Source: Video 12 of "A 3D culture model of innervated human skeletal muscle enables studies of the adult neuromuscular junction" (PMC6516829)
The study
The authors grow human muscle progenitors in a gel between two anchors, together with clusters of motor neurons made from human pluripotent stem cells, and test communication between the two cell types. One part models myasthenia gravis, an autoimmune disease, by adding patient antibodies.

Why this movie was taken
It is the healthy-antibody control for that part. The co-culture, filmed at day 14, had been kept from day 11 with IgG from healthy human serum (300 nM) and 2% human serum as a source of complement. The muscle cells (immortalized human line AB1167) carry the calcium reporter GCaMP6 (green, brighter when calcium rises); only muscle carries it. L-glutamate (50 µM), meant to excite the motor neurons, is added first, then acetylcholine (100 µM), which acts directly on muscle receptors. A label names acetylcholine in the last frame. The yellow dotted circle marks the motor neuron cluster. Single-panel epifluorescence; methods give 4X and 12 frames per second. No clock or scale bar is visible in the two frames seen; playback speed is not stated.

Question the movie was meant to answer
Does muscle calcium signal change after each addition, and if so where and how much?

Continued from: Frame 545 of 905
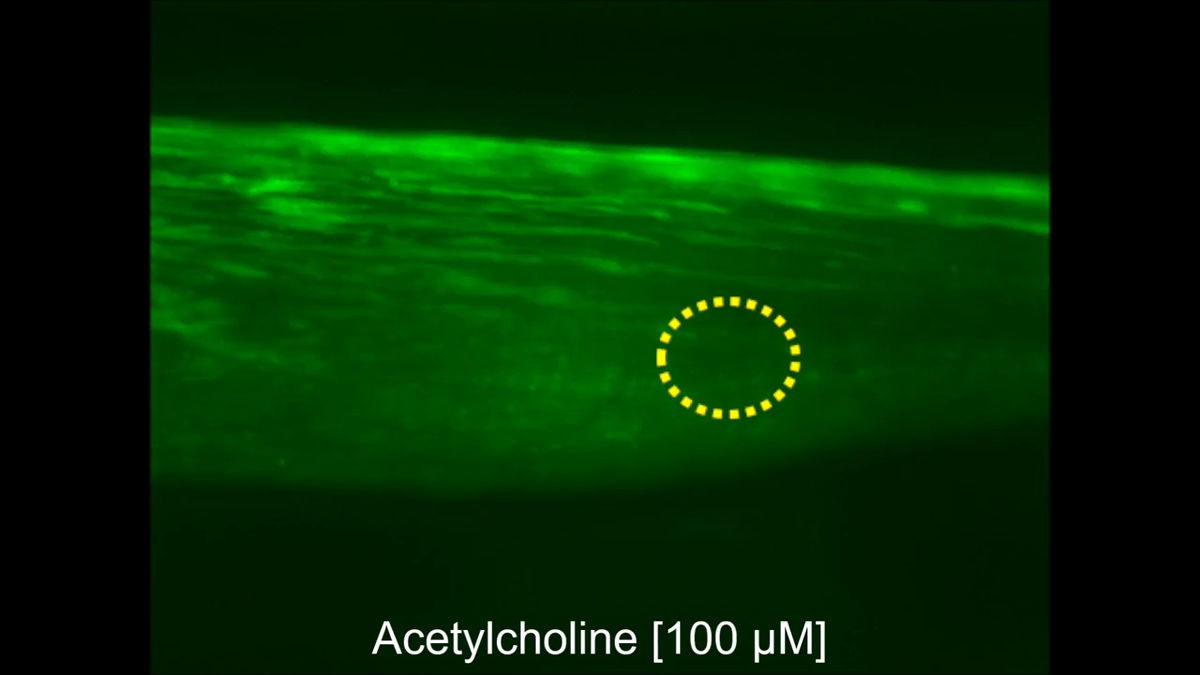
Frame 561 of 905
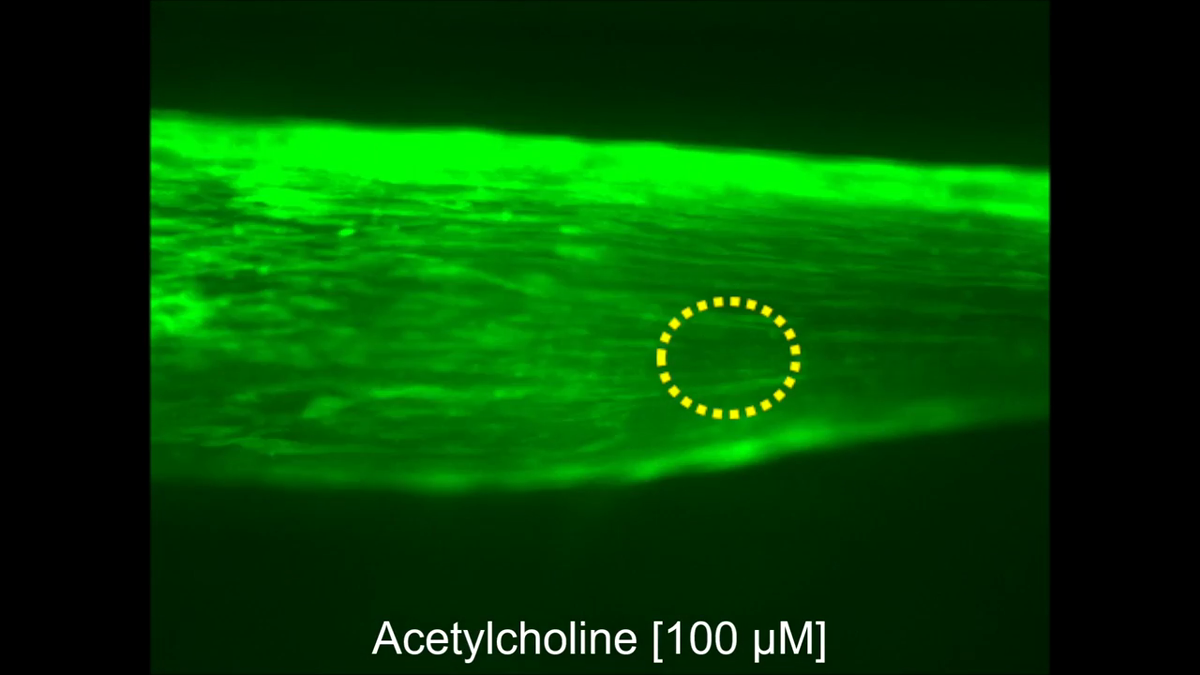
The acetylcholine response is sweeping down through the bundle, so the lower fibres respond too and were late rather than unresponsive. GCaMP6 climbs continuously along the upper edge until the signal saturates, which hides the true peak there, and fibres light up at progressively greater distances below it. The interior of the thick part is already rising when its lower edge is still dim, whereas the lower edge below the cluster brightens early as a continuous rim. This order fits acetylcholine arriving from the upper side and crossing the tissue, with a second entry from the bath below the cluster, although fibres could also differ in maturity or receptor number.

No fibre group visibly recovers, unlike the brief flares under glutamate. Acetylcholine staying in the bath probably keeps nicotinic receptors opening and calcium release ahead of reuptake. Muscle around the cluster rises only modestly so far, so the response is not centred on the neurons. The tissue also shifts slightly toward the thick part as the response spreads; contraction could do this, but so could liquid flow or refocusing.

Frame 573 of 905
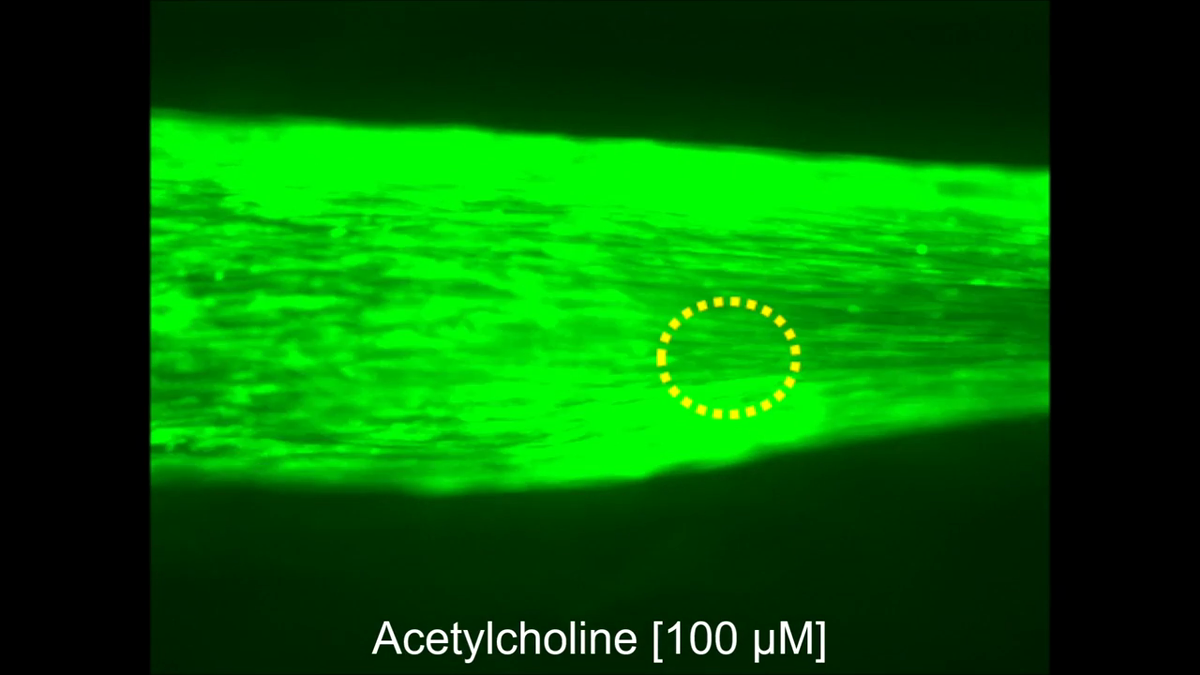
The acetylcholine response now involves nearly the whole bundle. The strong signal widens downward from the upper edge, and in the same interval GCaMP6 along the lower edge below the cluster surges and spreads into the adjacent fibres, so the fibres between them rise from both sides. The interior of the thick part and the muscle beside the cluster reach half of their rise by about frame 567, but the lower edge of the thick part is later, and the core of the narrow end remains dimmest. Acetylcholine entering mainly from the upper side, and also from the bath below the cluster, would give this order, although the fibres could also differ in maturity or reporter level.

Muscle around the cluster is no longer only modestly active: its lower side responds strongly, while the circle's upper part lags. Direct receptor activation is enough to explain this, without neural drive. Functional acetylcholine receptors therefore appear widespread after healthy IgG and complement, but saturation now hides peak size and any recovery at the edges. Small bright landmarks shift slightly toward the thick part, perhaps through contraction, though drift could do the same.

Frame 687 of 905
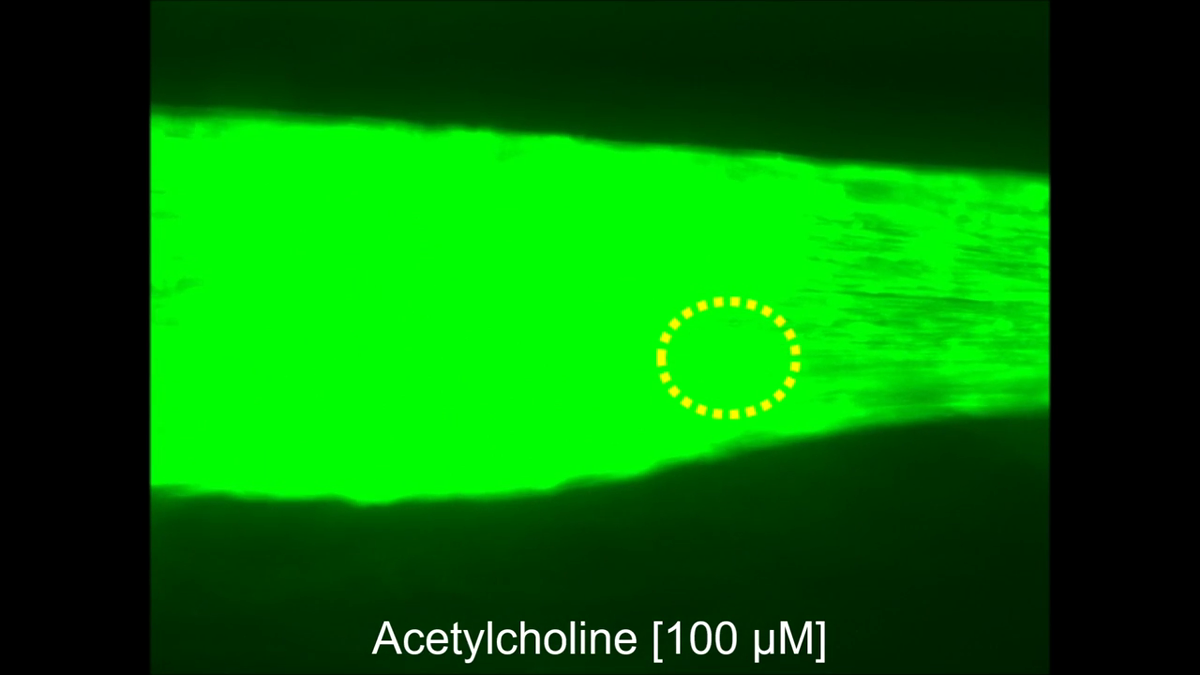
The muscle fibres now hold high calcium through almost the whole bundle. GCaMP6 fills the dim interior quickly early in the interval, beside the cluster first and at the far thick end later, and the thick part then stays at its ceiling. Continued nicotinic receptor opening probably sustains this calcium release, although saturation could hide a partial fall from receptor desensitisation or reuptake. Fibres toward the narrow end rise strongly too, peak at about frame 635 to 650, and have begun to dim slightly; the same fibres dim when followed as they move, so their calcium is probably starting to fall.

The bundle is probably contracting. Landmarks in the narrow end slide steadily toward the thick part by about a tenth of the visible tissue length. Early in the interval those near the narrow end move farther than those in the thick part, so the muscle between them shortens, which drift of the whole tissue would not do. Uneven force between the anchors would pull tissue this way. The fixed circle therefore no longer marks exactly the same muscle. The widespread response again fits preserved acetylcholine receptors after healthy IgG and complement.

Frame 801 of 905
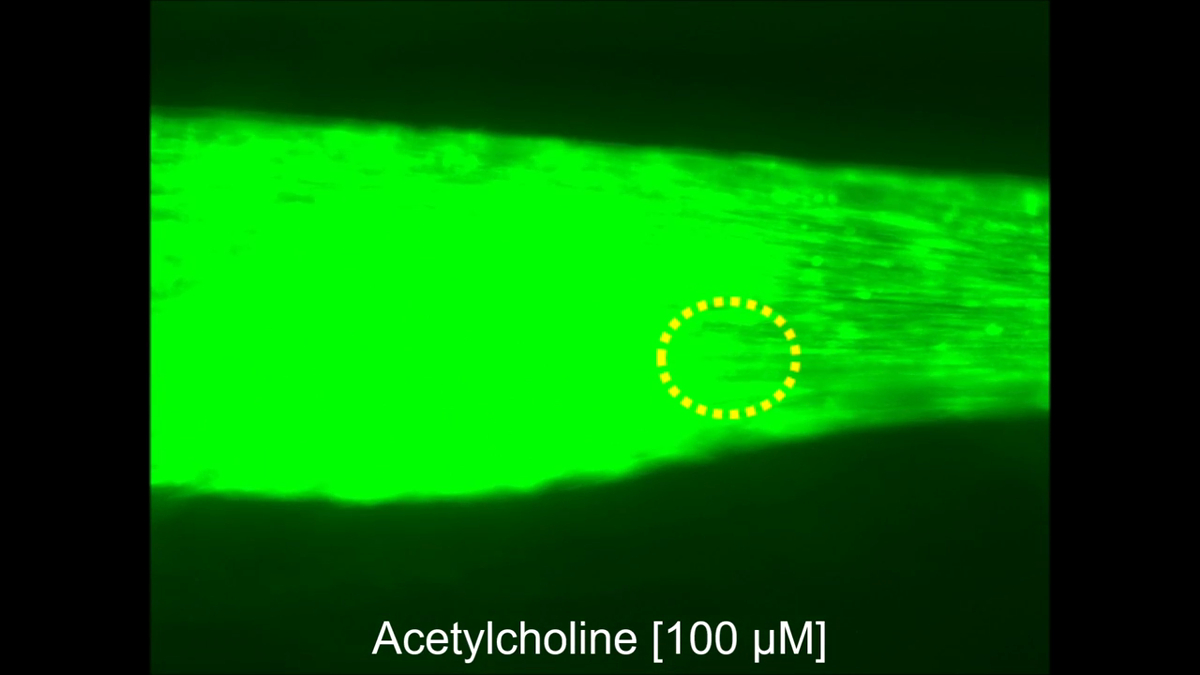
The muscle is slowly coming down from its acetylcholine peak, starting where the tissue is thin. GCaMP6 dims gradually across the narrow end, then in the side of the circle facing it, and later along the upper edge of the thick part, so separate fibres show again. Reuptake into the sarcoplasmic reticulum is probably overtaking release as nicotinic receptors desensitise or cholinesterase breaks down acetylcholine; bleaching could add to the dimming. The upper edge, among the first to respond, is also among the first to fade, but the thick interior is still saturated and may be falling unseen.

Landmarks slide a little further toward the thick part, by about a sixth of the earlier distance, and stop at about frame 755, so the bundle has stopped shortening or holds its tension while calcium falls. The dimming continues in the same tracked fibres after movement ends, so it is not caused by other tissue sliding into view. Some small round cells stay bright as neighbouring fibres fade, perhaps poorly differentiated cells that clear calcium slowly. The decline is not centred on the motor neuron cluster.

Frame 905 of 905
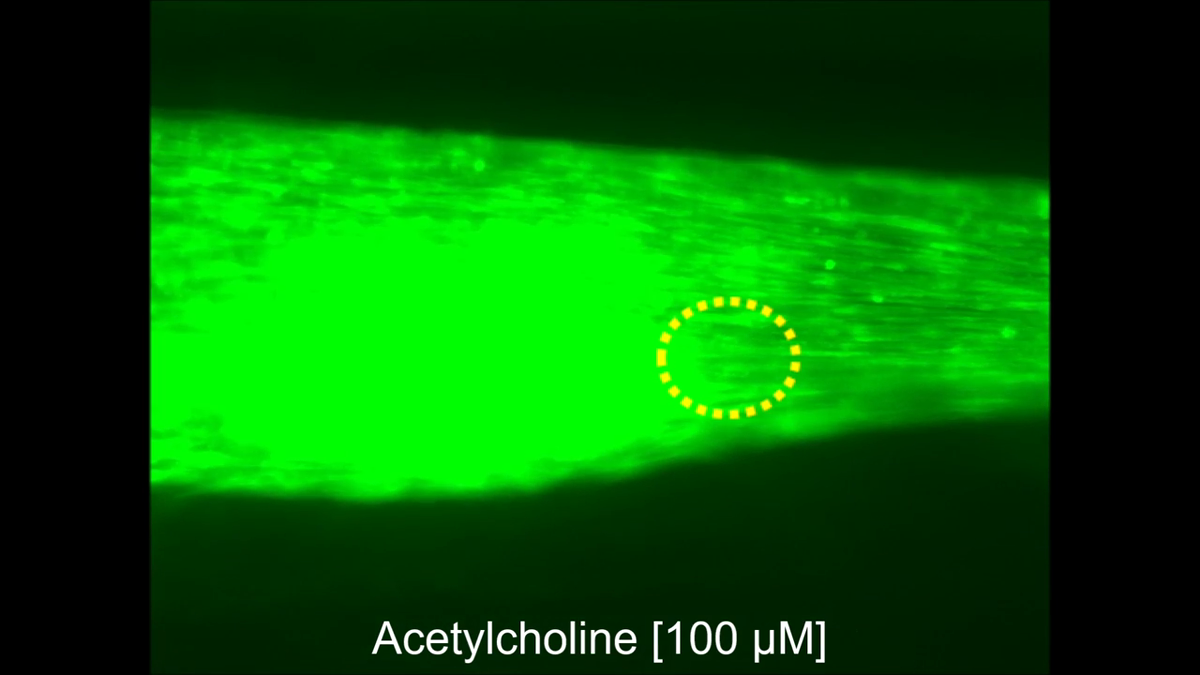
The muscle fibres are now recovering across most of the bundle and are probably relaxing. GCaMP6 falls steadily from the narrow end through the circle, along the upper edge and at the far thick end, with the lower rim following late, so individual fibres reappear. Only the core of the thick part, a little over a third of the tissue, is still saturated. Deep fibres may clear calcium later, but thicker tissue also adds up more signal and would leave saturation last.

Small round cells beyond the cluster drift back toward the narrow end, but only by about a tenth of their earlier slide, so relaxation has barely begun. Landmarks in the thick part move back less than those in the narrow end, which means that the muscle between them lengthens; relaxation explains that better than drift of the whole tissue, though it does not prove it.

In this culture, healthy IgG and complement left a widespread acetylcholine response, consistent with working receptors, and fibres able to start recovering. Glutamate gave repeated flares in several sets of fibres rather than a response of the whole bundle, which probably reflects neural transmission but was not tested with a blocker.

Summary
Motor neurons normally release acetylcholine onto muscle fibres; nicotinic receptors open, the fibre depolarises, and its sarcoplasmic reticulum releases calcium, which GCaMP6 reports. Times are frame numbers, because playback speed is unknown.

Before any addition (1–89), the bundle rested while a few single cells and one long fibre fired. After glutamate (label from 91), several sets of fibres began to fire repeatedly: the upper edge from about 147, a band running beside and below the cluster from about 167, and the lower edge from about 195. Each set was nearly in step along its length but out of step with the others, with cycles of about 30 to 40 frames lasting to 451. By 455 the label was gone and the muscle was quiet, probably in a new, dimmer recording.

Acetylcholine (label at 545) triggered the only bundle-wide response. Calcium rose first along the upper edge, then downward through the thick part and inward from the rim below the cluster (561–573), and was high almost everywhere by 687. Tissue slid toward the thick part and shortened, probably contracting. Calcium fell from about 650 in the narrow end and later along the upper edge (801–905), and landmarks moved back by about a tenth of their slide. The thick core was still saturated at the end.

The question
The movie answers this largely. For acetylcholine, muscle calcium rises strongly through nearly the whole bundle, upper side first (545, 573, 687), and partly recovers (905). Saturation prevents measuring the peak.

For glutamate, activity rises clearly but in sets of fibres rather than everywhere. Tissue that flickered by more than 5% went from about 1% of the area before glutamate to about 14% during it, and about 0.5% in the later recording. The muscle beside the cluster takes part, without being the centre. The same measure finds almost no flicker under glutamate in the muscle-only culture (Video 3) or in the co-culture given myasthenia IgG (Video 11). In a similar human co-culture, glutamate responses were inhibited by receptor blockers [PMC12817423]. Neural transmission is therefore the likely cause, but this culture had spontaneous firing and no blocker was used.

Working acetylcholine receptors persist under healthy IgG and complement. The myasthenia culture in Video 11 also responds to acetylcholine, with much less saturation, but one culture of each kind cannot show how far receptors are reduced.

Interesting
1. Sets of fibres flared rhythmically under glutamate, each in step along its length and independent of the others (147–451). They could be motor unit-like groups sharing an axon, or immature fibres coupled by gap junctions. Confidence in the pattern is high, in its cause low. Compare tubocurarine and gap-junction blockers on the same culture, and label axons.

2. The acetylcholine response swept from the upper edge downward, with an early second front at the rim below the cluster, and reached the lower edge of the thick part late (545–580). Delivery from one side is likely, with moderate confidence, but fibres could differ in maturity or receptors. Add a fluorescent tracer with acetylcholine, reverse the side of addition, and stain receptors in cross-sections.

3. Calcium fell with no visible washout, earliest in the thin end and upper edge (650–905), while the tissue had hardly moved back. Receptor desensitisation or acetylcholine breakdown could explain this; the decline is fairly certain, its cause is not, and bleaching may contribute. Repeat at lower exposure with carbachol, which resists cholinesterase, or with a cholinesterase inhibitor, then apply a second acetylcholine dose. Tracking anchor deflection would show whether force falls too.

